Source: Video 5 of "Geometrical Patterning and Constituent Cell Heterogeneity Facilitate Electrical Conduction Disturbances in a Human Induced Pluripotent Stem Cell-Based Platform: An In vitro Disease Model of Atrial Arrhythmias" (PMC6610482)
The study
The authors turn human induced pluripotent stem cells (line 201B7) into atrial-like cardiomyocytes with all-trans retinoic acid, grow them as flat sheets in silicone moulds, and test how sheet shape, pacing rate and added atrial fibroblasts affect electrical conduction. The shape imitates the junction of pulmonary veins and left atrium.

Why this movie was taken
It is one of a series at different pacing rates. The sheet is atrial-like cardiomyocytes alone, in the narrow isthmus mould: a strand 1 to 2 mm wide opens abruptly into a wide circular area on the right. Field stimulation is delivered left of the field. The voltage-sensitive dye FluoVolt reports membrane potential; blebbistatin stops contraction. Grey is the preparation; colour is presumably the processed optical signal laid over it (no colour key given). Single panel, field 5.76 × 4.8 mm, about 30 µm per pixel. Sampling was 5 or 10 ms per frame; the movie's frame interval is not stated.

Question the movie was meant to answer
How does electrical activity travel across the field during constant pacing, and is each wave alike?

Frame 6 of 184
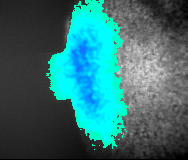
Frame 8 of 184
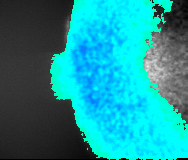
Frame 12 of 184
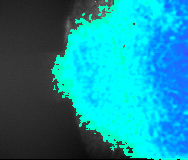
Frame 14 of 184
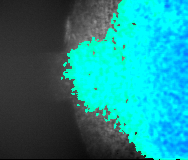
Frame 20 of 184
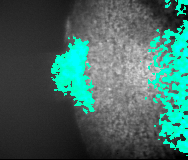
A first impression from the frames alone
Stable 2:1 conduction in the centre beside 1:1 conduction in the flanks, from a constant stimulus. Seen: waves 1 and 3 capture the whole visible broad area. Waves 2 and 4 stall about 1 mm beyond the mouth (frames 24 and 55) and survive only as two arms around an unexcited, rounded centre. The notes report the same strict alternation over all twelve beats. Established: incomplete sodium-channel recovery and source-sink mismatch favour block where tissue expands. Inference: one geometry and one rate sustain two conduction ratios side by side, which repeatedly creates free wave ends, a possible substrate for reentry. A convex source at the mouth would be expected to fail broadly; here failure is confined to the axis.

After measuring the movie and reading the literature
Every second beat skips the sheet's centre
In one sheet paced steadily at about 6.5 beats per second, every second wave leaving the narrow strand dies straight ahead but survives along the edges of the wide area, a pattern the source paper already plots and names.

The observation holds, for one sheet and one recording. Twelve waves leave the strand, one every 15.4 frames, which fits 6.5 Hz at 10 ms per frame. All twelve reach four sites along the edges; only the six odd ones reach four sites along the axis. New-onset maps agree: even waves capture 56-59% of the tissue, and nearly every pixel is always or never reached by them. The even wave dies about 1 mm past the mouth, six times of six.

The movie cannot exclude a threshold effect, since colour lies over one frozen picture. The published traces can, at two axial sites: six upstrokes against about twelve at the mouth (Fig. 6F). The 1:1 zone is uneven: far flanks and mouth alternate in amplitude, near flanks do not.

The same sheet at 5 Hz passes 7 of 7 waves everywhere; at 7 Hz block is irregular and even the flanks miss beats. One sheet without isthmus passes 9 of 9 at 6.5 Hz. Coculture fails nearer the mouth. Video_4 repeats this movie's frames. So strict 2:1 beside 1:1 appears in none of four independent movies.

Why the centre? Sodium-channel recovery and current load are untested. Among tissue activated at the same moment near the block line, the part about to block has had less recovery time (AUC 0.91-0.96). Its odd-beat response lasts 9 frames against 4-6 in the flanks; at 5 Hz these places are alike (11, 12, 10). So the difference is not fixed. I infer that a skipped beat lets the centre rest and respond long, which blocks the next wave; cause and consequence are not separated. Against this, farther out the same test fails or reverses (AUC 0.35-0.81), and pooled over the field it gives 0.78 or 0.54 by level. Pure failure at the mouth fits poorly, since every wave passes it.

The source paper already has the finding. It names 2:1 block for this movie and plots the full wave beside the crab-claw wave with a block line. Its discussion notes the distal site and concave front, and proposes mild source-sink mismatch with local dispersion of refractoriness. It calls such block a prerequisite for reentry, yet AF was not induced. A model paper describes self-extending every-second-wave block (PMC4935945). What remains is small: no flank trace, no map of flank alternation, no test of the loop. Supplementary images 1-5 do not bear on it; 6 and 7 rendered black. Interest is low.

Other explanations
(1) Pure source-sink mismatch at the mouth: about 7%. For: isthmus dependence (Table 1). Against: 12 of 12 waves pass the mouth; the stop is about 1 mm later; block at the interface with convex front is the geometric type, as the authors say. (2) Fixed local heterogeneity of this one sheet: about 20%. For: the block edge repeats on 6 of 6 even beats; the centre lags on odd beats, and also in the non-isthmus movie at frame 5, so a central lag does not need an isthmus. Against: no centre-long gradient at 5 Hz in the same sheet, and irregular block at 7 Hz. (3) Display threshold hiding full-size beats: about 2%; contradicted at the two published axial sites. (4) Spliced or looped frames: about 1%; counts vary from beat to beat and near-identical frames are diastolic only.

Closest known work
PMC6610482 (source, opened): nearest; same recording, same 2:1 and crab-claw maps, nearly the same explanation. Left over: the beat-by-beat pixel count, the flank alternation, and the absence of the recovery gradient at 5 Hz. PMC4935945 (opened, passages): simulation in which every second wave blocks at a region of longer refractoriness, and the blocked area spreads because period-T and period-2T tissue differ in duration; same self-maintaining idea and coexistence of 2:1 with 1:1; differs in being a model without patterned geometry. PMC4829862 (opened, passages): rapid pacing of rat monolayers with myofibroblasts gives islands of discordant alternans; shares rate plus heterogeneity, but not a stable 2:1 centre. Rohr and Kucera 1997, Fast and Kleber 1995, Auerbach 2011: known here only as cited by the source. PMC10798559: search hit, not opened.

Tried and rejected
Reading sub-threshold voltage from grey pixels: impossible, underlay static. Video_4 as a 6 Hz comparison: same frames. Whole-field recovery gap as predictor: AUC 0.78 at 50%, 0.54 at 80%; matched by activation time it works near the block line and fails farther out, down to 0.35. Raw on-axis front trace on even beats: contaminated by late colour of the previous beat, replaced by new-onset maps. My first statement of 6-9 frame delays at all far flanks: wrong, corrected with a check. Video_7 lower-flank ROI gave 10 crossings for 9 beats, one extra crossing at frame 22 not explained. Searches found no open paper nearer than the source.

